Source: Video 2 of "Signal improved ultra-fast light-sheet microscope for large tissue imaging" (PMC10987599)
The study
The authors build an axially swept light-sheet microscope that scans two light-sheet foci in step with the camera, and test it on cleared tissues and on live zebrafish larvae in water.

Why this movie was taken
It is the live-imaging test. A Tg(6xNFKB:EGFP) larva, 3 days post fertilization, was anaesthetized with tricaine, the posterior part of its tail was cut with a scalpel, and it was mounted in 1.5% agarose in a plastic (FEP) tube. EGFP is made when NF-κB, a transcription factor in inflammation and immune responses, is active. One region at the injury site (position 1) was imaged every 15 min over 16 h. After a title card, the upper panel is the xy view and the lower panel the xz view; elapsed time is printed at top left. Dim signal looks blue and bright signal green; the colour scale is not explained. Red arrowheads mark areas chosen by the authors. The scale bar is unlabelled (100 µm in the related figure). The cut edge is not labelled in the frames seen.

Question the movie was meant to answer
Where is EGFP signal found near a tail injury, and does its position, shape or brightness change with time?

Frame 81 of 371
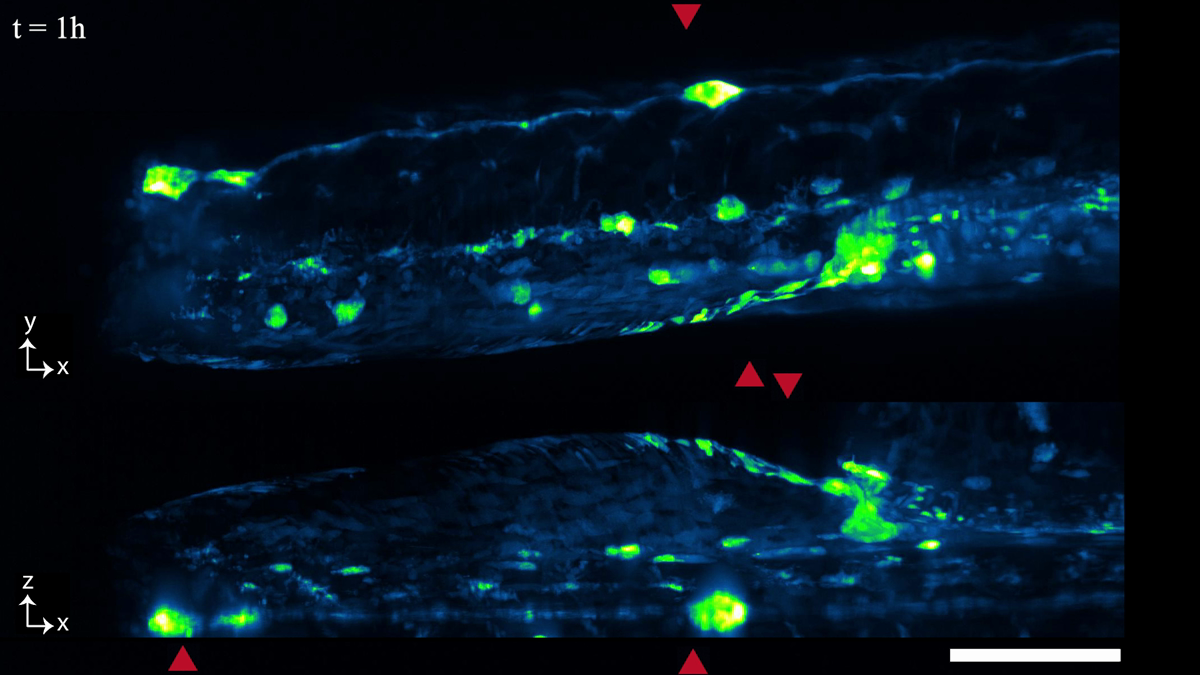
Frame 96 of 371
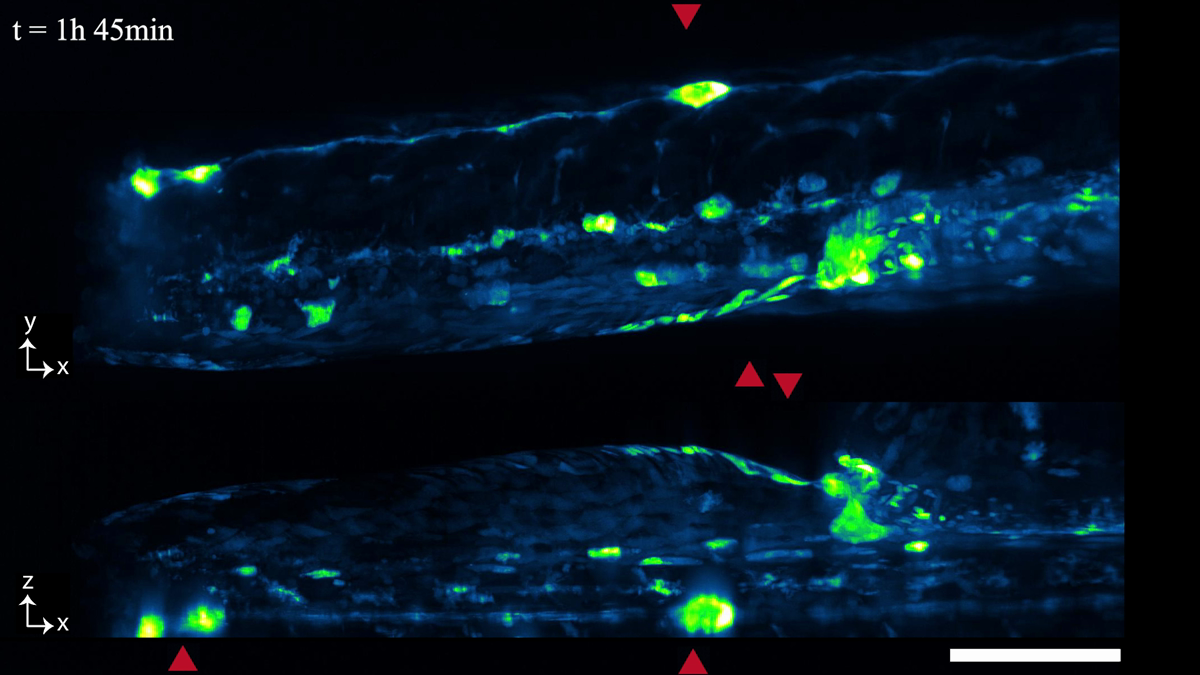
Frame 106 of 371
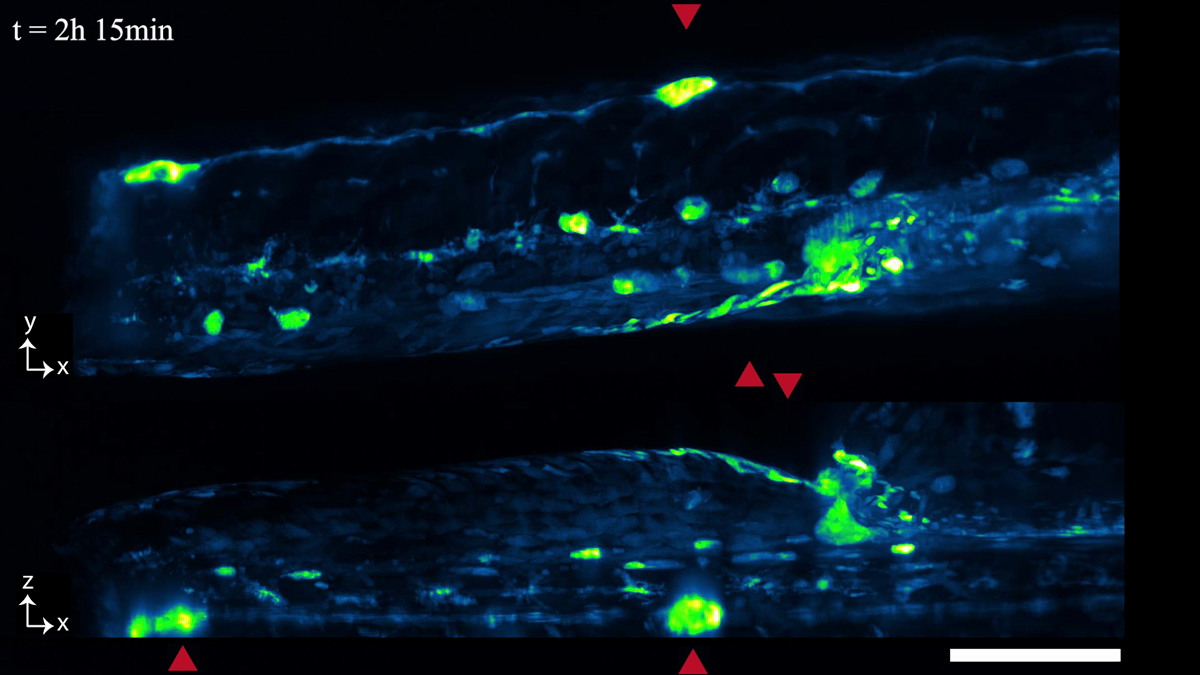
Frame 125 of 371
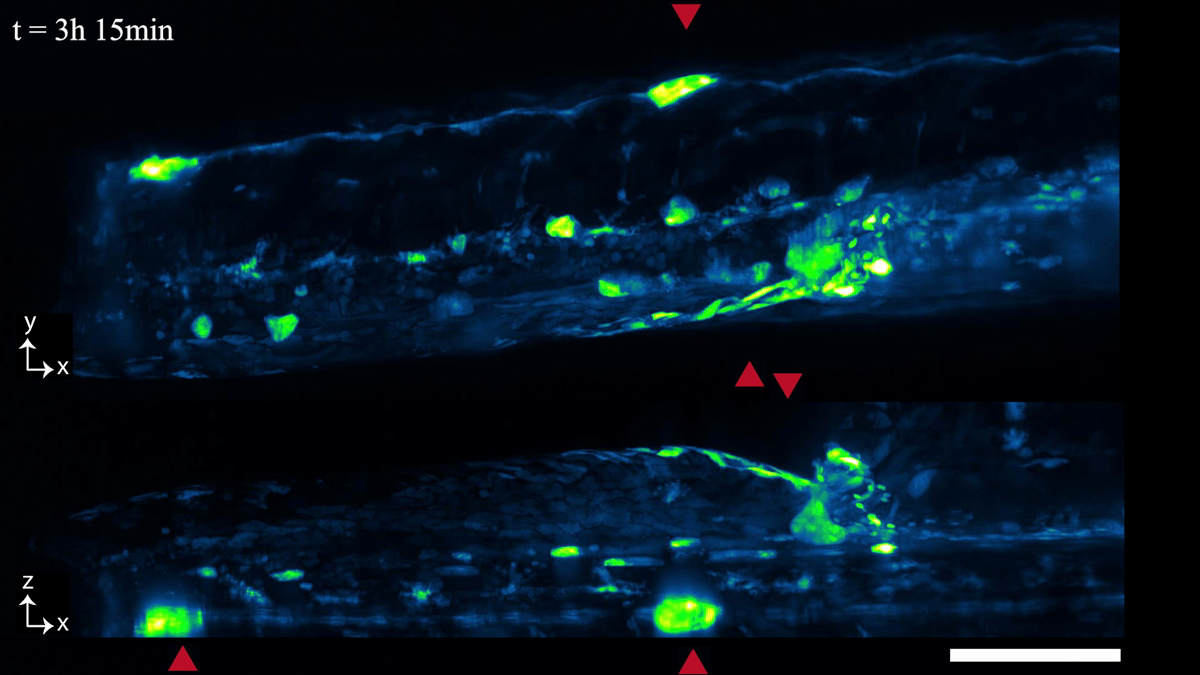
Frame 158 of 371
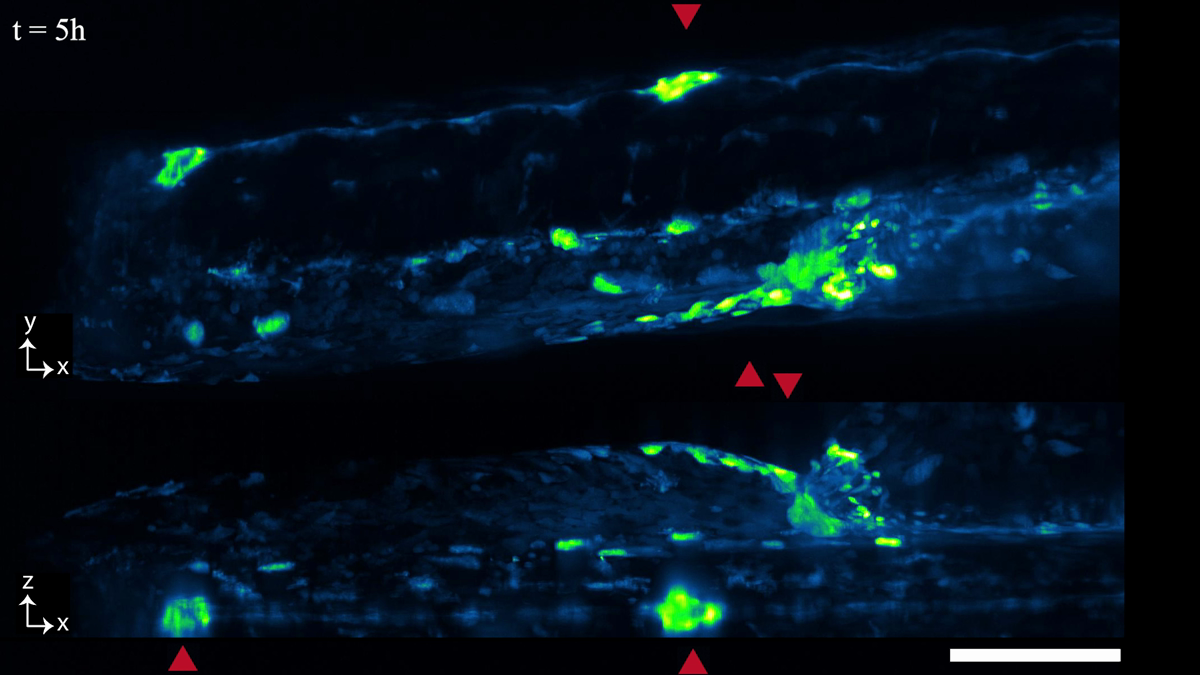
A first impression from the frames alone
Neighbouring clusters fuse, then retract against the tissue drift. Seen: two bodies on one strand join by 2 h 15 min, become one block in xz by 2 h 45 min, and their outer edge then moves away from the blunt end while nearby internal cells drift toward it. Inference: active cohesion, strand tension or contraction fits the opposed motion better than carriage alone. This could be a repair response of a truncated lateral line, but skin may also move independently of deep tissue.

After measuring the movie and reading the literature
Two cell clumps merge at a cut tail
In one fish larva with a cut tail, two glowing cell clumps at the wound, probably sense-organ cells, joined into one within about an hour and the joined clump then drew back from the wound by roughly 20 µm in two hours while the tissue around it did not.

What could not be tested comes first: there is no lateral-line marker, no trackable skin cell beside the cluster, no perturbation, and only one cut larva. Cause and cell identity are therefore inferred.

What is seen, in 1 of 1 cut larvae, is a merger followed by a withdrawal. Two bright bodies lie on one strand at the probable cut end, bridged from the first frame. The gap stays dark until 1 h 45 (0.12-0.19 of the dimmer peak) and fills to 0.93 by 2 h 45. The side view shows a single block from 2 h 30, so this is more than overlap in projection. The merged body later looks ring-like.

The two phases deserve different confidence. During the joining, the whole tail slides toward the cut; the inner body goes with it and the outer body lags. The dim stump outline lags too, and shares about half of the outer edge's shift. So the joining may be partly passive, with tissue sliding under a superficial body. The withdrawal is cleaner. From 2 h 45 to 5 h the outer edge moves 32 px (about 19 µm) away from the blunt end while the stump outline stays within 2-3 px and deep tissue moves 8-14 px the other way. Movie 3 gives 33 px, but it is another depth of the same fish. In the uncut fish, five tail clusters kept their spacing within about 1 px.

Local gathering of the cluster's own cells is my best explanation, at about 50%. A shortening strand is disfavoured, because in the clean phase the strand lengthens slightly in both depth stacks. Skin carriage stays open at about 30%: published wound contraction is over within about an hour, but skin here was not resolved. Signal also falls over these hours, so some cell loss is possible. Retraction is not general to this strand: the next cluster spreads toward the cut instead.

The paper marks the cluster with arrows, and Supp. Fig. 27 shows the two-body and one-body stages under the words 'migratory behavior or change in morphology'. It does not describe or plot a fusion. The nearest study opened, PMC9285731, made the same kind of cut and saw new clusters at about two days with neuromast cells mostly staying put. What remains new is the hours-scale merger and withdrawal, in one animal. It is a real but small observation, related to known lateral-line convergence and rosette fusion, and worth repeating with skin and lateral-line markers.

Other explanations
1. Superficial carriage by skin or wound face (about 30%). For: the stump outline lags deep tissue during joining, as the cluster does; fin-fold epidermis contracts after amputation (PMC3527495). Against: after 2 h 45 the outline is still while the cluster withdraws; published contraction is over by about 30 min with closure by about 1 h. Not excluded, because no skin cell beside the cluster was tracked; the outline is dim and its tissue layer is unknown.
2. Outer body held in place (by agarose or wound face) while the tail lengthens beneath it. Could explain the joining (about 35% for that phase alone); cannot explain the later withdrawal.
3. Recoil of one torn or stretched neuromast, not fusion of two organs (about 40% as an identity question, compatible with the best explanation). For: the bridge in the first frame.
4. Death or loss of the outer body, so its edge only seems to retract (about 10%). For: the intensity proxy falls from 822 to 516 between 1 and 5 h, so some cell loss is possible. Against: the outer body stays bright while the gap fills; relative thresholds agree.
5. Drift, clipping or projection alone (about 5%). Survives subtraction, xz view and a second depth stack.
6. NF-κB-positive leukocytes gathering on the cluster (about 5%). None seen joining.

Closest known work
Nearest: PMC9285731 (opened). Same: 3-dpf larvae, tail fin cut removing neuromasts L6-L8, lateral line followed at the cut. Differs: 92.7% of larvae had no cluster in the injured line at 1 dpa, clusters formed by 2 dpa, neuromast cells mostly stayed in place, nerve and Schwann cells did not visibly retract. What is left as new: joining and withdrawal of existing clusters within hours, in one larva.
PMC4823859 (opened): interneuromast cells converge and seal a ~56 µm gap within 24 h of neuromast ablation; no end-piece drawn inward.
PMC12190344 (opened): rosettes in the embryonic primordium fuse when leading cells slow; no wound.
PMC3527495 (opened): early epidermal contraction after fin-fold cut.
PMC10377570 (opened): same reporter; passages returned for neuromast and lateral line did not describe them.
PMC7688310 (not opened, abstract only): primordium cells crawl against the skin.

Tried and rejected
Dimming or threshold artefact: three thresholds and two projections agree. Repeated frames: one frame per time point used. xy overlap: rejected by xz. Strand shortening: disfavoured in both depth stacks.
Failed or adverse measurements: skin tracks (ventral skin, xz skin) are inconsistent and unusable; some landmark tracks jumped (muscle 500,200; late ventral skin); automatic peak pairs in xz and movie 3 picked other objects, so the gap ratio rests on movie 2 xy alone; the stump outline lags deep tissue during joining; some movie-3 strand columns next to the cluster (x = 240-280) also lag the deep tissue in that phase (-45 to -50 against about -73 px); the outer edge jumps outward-inward by about 20 px at 1 h 15 and the half-maximum edge fluctuates by about 15 px after 6 h as the signal dims. Second cluster: its caudal edge moved toward the cut, 688 to 620 px by 8 h, with a jump at the last point, so inward retraction is not general to clusters on the strand.

